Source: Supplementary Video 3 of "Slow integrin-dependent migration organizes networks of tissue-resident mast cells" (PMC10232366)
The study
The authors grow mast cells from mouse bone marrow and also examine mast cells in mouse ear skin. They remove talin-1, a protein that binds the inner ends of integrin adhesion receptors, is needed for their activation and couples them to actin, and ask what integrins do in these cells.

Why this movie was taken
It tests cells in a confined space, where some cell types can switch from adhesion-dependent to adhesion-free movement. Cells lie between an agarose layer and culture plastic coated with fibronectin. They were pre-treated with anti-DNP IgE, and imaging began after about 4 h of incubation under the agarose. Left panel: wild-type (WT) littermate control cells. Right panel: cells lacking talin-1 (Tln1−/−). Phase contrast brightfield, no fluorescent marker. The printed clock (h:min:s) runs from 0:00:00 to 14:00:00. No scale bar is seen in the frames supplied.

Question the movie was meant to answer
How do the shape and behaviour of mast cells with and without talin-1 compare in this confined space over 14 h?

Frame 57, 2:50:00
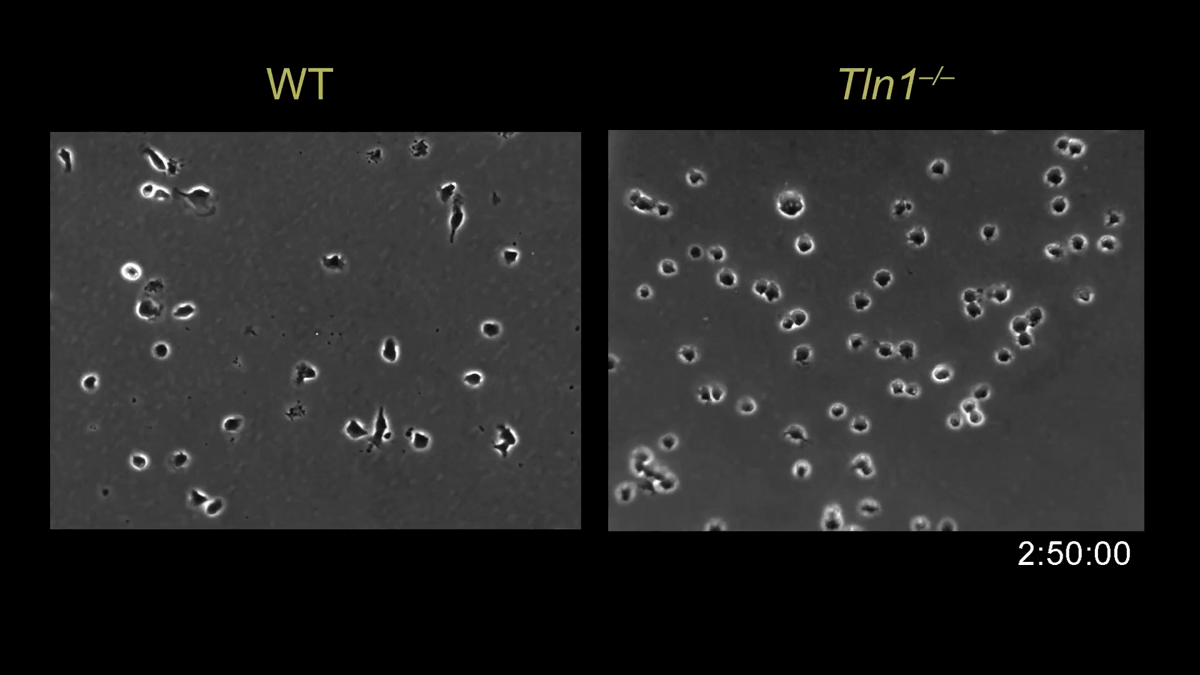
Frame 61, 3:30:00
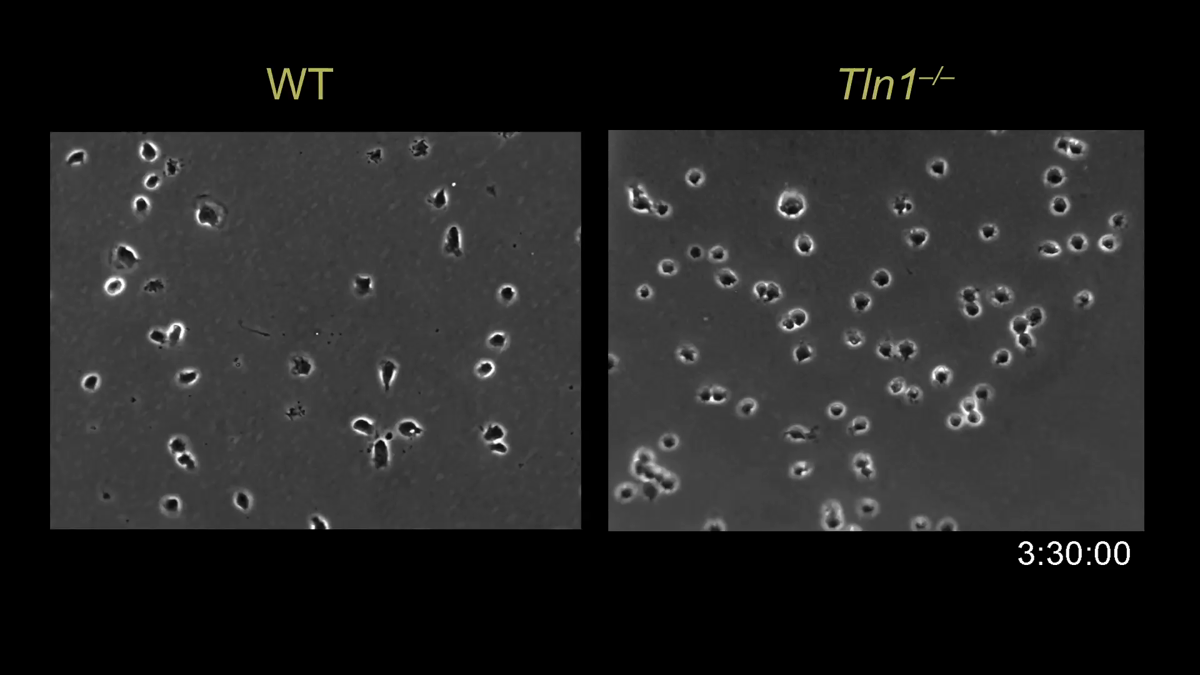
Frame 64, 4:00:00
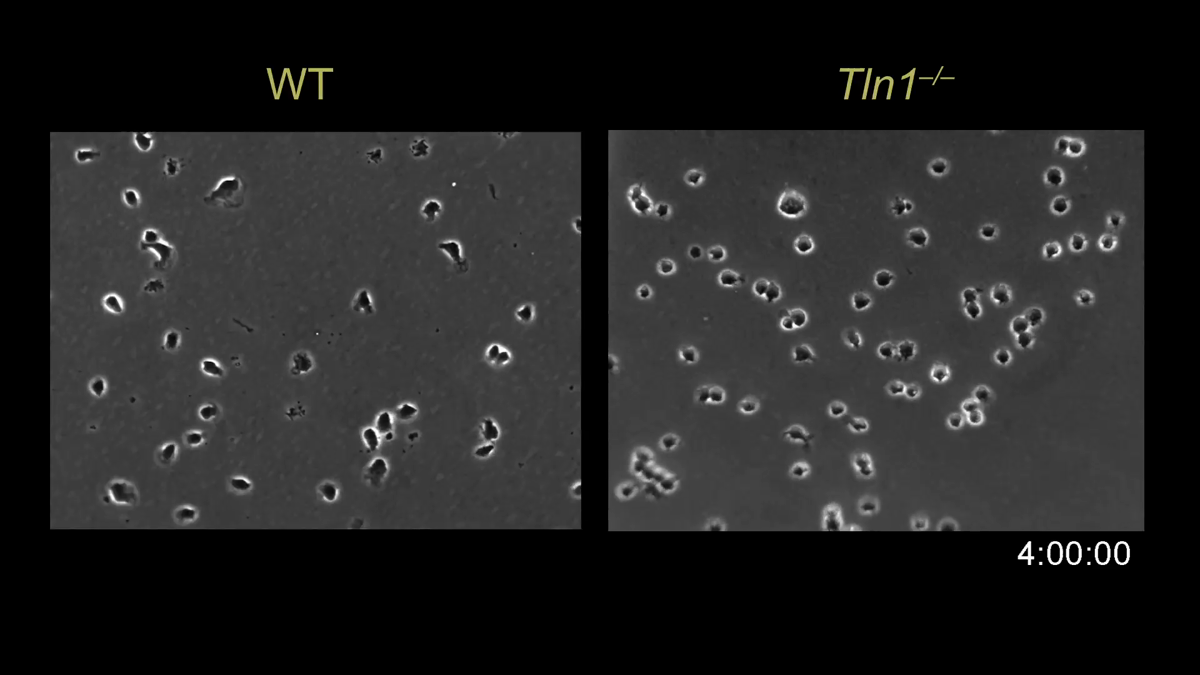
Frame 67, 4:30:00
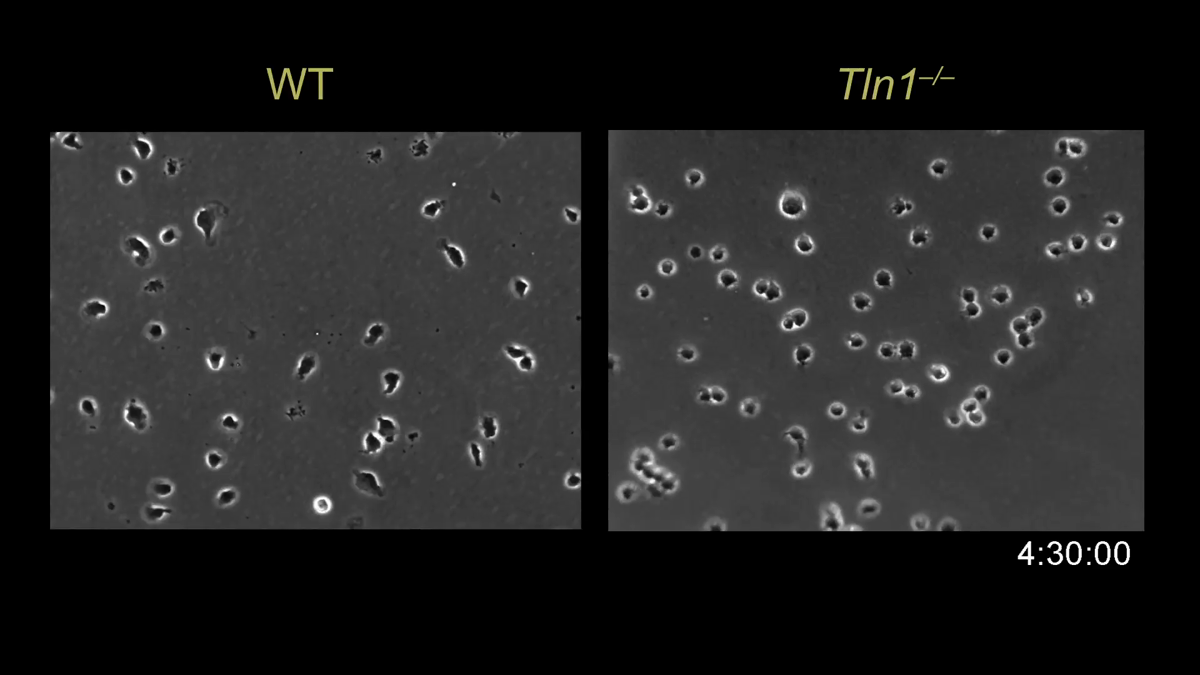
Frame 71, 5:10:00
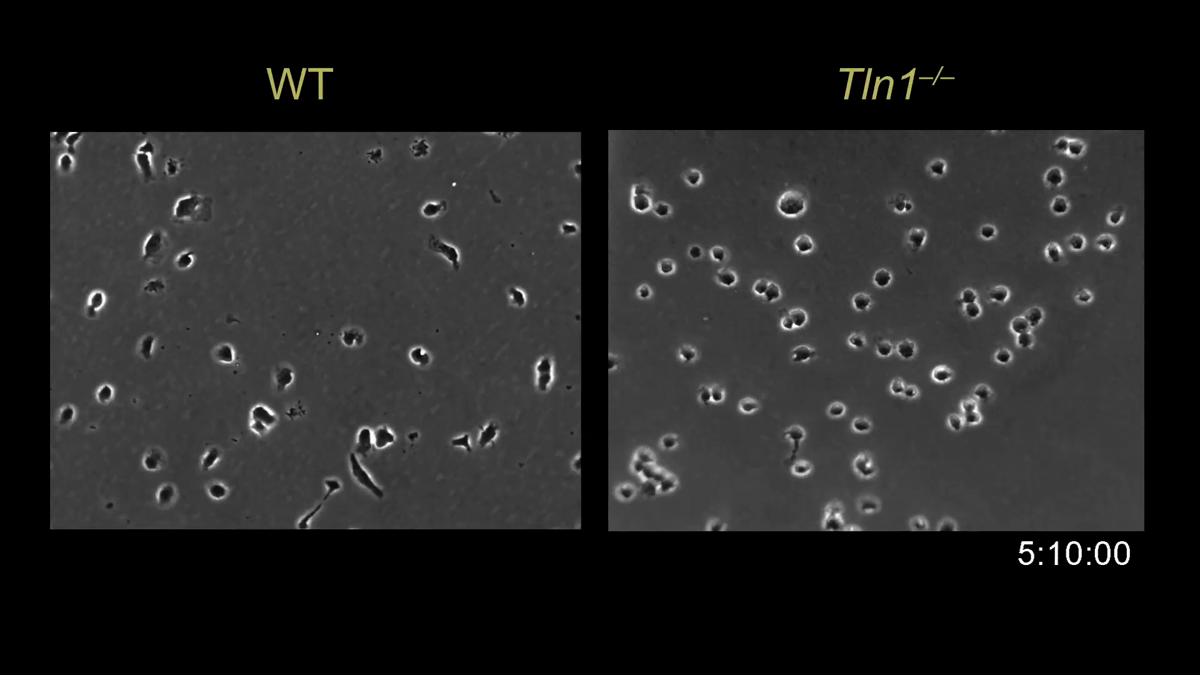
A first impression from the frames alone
Motile cells repeatedly visit immobile ragged remnants, and one cell lies against or very near the same remnant from 12:00 to 14:00. Seen: cells lie against or next to the upper ragged remnant around 2:40-3:10 and 9:30-10:40. A cell sits just above it in every sampled frame from 12:00 to 14:00, although most contacts between live cells are brief. Cells also touch the lower remnant around 6:00, 7:30, 11:30, 12:20 and 13:30. The upper remnant changes from spiky to a paler, half-moon-like outline. Inference: mast cells may be held by, probe or nibble dying cells. Chance meetings in a crowded field and extra adhesion to residual matrix are simpler alternatives. Cell identity between sampled frames is likely but not proved.

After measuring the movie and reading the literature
Mast cells meet dead-looking debris only by chance
Crawling mast cells bump into five fixed, dead-looking remnants about as often, for about as long and at the same speed as at random places in the same dish, although one remnant of the five did change shape while a cell passed against it.

Mast cells crawl slowly and at random in the thin space under agarose. A first reader noticed that some come up against ragged, motionless bodies, that one seems parked beside such a body for the last two hours, and asked whether mast cells hold or nibble dying neighbours.

What cannot be tested comes first. There is no death dye, no label to show uptake and no second field; the other movies opened cannot test it. That the bodies are dead cells is inferred.

The bodies are real: five, fixed throughout, with 35 contact episodes between them. The cell beside the upper one at the end is a single cell, followed from 10:00 to 14:00. It comes close only at 12:30, not 12:00, and a bright halo usually separates the two.

Are the visits more than crowding gives? A remnant had a cell beside it in 21% of frames against 30% at random points, received 7.0 visits against 6.1, and its longest visit lasted 7.2 frames against 11.6. None of the five exceeds the top 5% of random points for occupancy or dwell, and 37% of random points have a stay of 12 frames or more. The same measure does find three places where slow cells really sit. The lower remnant has many short visits, which is at the high end for one of fifteen comparisons.

Cells do not slow near remnants: 9.1 against 9.5 pixels per frame. The cell that lingers is the slowest of 22 in that interval, but it moved just as slowly before it arrived (4.4 against 4.6 pixels).

One result went against me. I first took the upper remnant's change to a paler half-moon for slow ageing. Finer measurement shows a step: it lost about a quarter of its dark pixels around 9:40-10:20, as a cell lay against and partly over its edge, while two other remnants did not change. This is one event. An earlier pass left the same remnant unchanged, and visits to three others caused no such loss. Pushing, lifting or flattening would look the same as nibbling, so the cause is open.

Two loose fragments lower right have cells beside them more often, but they were chosen after looking, move, and are partly miscounted as cells.

The paper describes random movement of these cells and does not discuss remnants. Uptake of damaged red cells by a mast cell line has been filmed (PMC6157386). Attraction or holding is not supported here; a weak effect cannot be excluded with five remnants in one field.

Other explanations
1. Cells are held by dying cells. About 2%. For: 10-frame stay by A. Against: 37% of random points have a run of >=12 frames; no slowing.
2. Cells probe or nibble remnants. About 6%. For: one event, A loses about a quarter of its dark pixels at about f98-102 as a cell passes against it. Against: f56-60 pass and the measurable visits to B, D and E gave no such drop; no piece is seen in the cell; pushing, lifting or flattening would look the same. Cause untested.
3. Extra adhesion to residual matrix. About 2%. Against: no change in step length.
4. Loose fragments at (390,437) and (413,435) attract or are carried by cells. About 2%. For: occupied 0.70 and 0.68 (5-6% of dummies as high), and shifted as cells pass at f42-85. Against: chosen after looking, partly counted as cell by the mask, not at those points early, in a busy path; seven sites pooled give 0.29, 0.10, 0.37.
5. Imaging artefact for A's change: not drift (<=0.5 px); D and B do not change then, so not focus or contrast alone. Slow fading of the whole panel exists as well (SD 19.2 to 14.3).

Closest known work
PMC6157386 (opened): live imaging of RBL-2H3 mast cells touching and taking up oxidatively damaged red cells. Same: mast cells meeting damaged cells under a microscope. Differs: labelled targets at 250 per mast cell, uptake shown; here fixed unlabelled remnants and no uptake shown. PMC10232366 (source, opened): random migration in this assay. PMC4947581 (abstract only): mast cell extracellular traps, a possible origin of ragged dead cells; untested here. Nine searches of open titles and abstracts found no paper on mast cells visiting mast cell remnants under agarose. Left as new: nothing established; one changed remnant is an anecdote.

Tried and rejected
My first reading of A's change as gradual ageing, shared by rarely visited remnants, is withdrawn: finer windows show a step during one visit. D does pale and lose sharpness slowly, but E's darkness hardly changes (-39 to -38). First contact mask counted some remnants as cells; stricter masks agree for A-E. First remnant-change test left too few clear frames. E's sudden correlation dips at f89-97 come from neighbouring cells in the box. Automatic tracks are short (median 4 frames), so the lingering cell was followed separately.

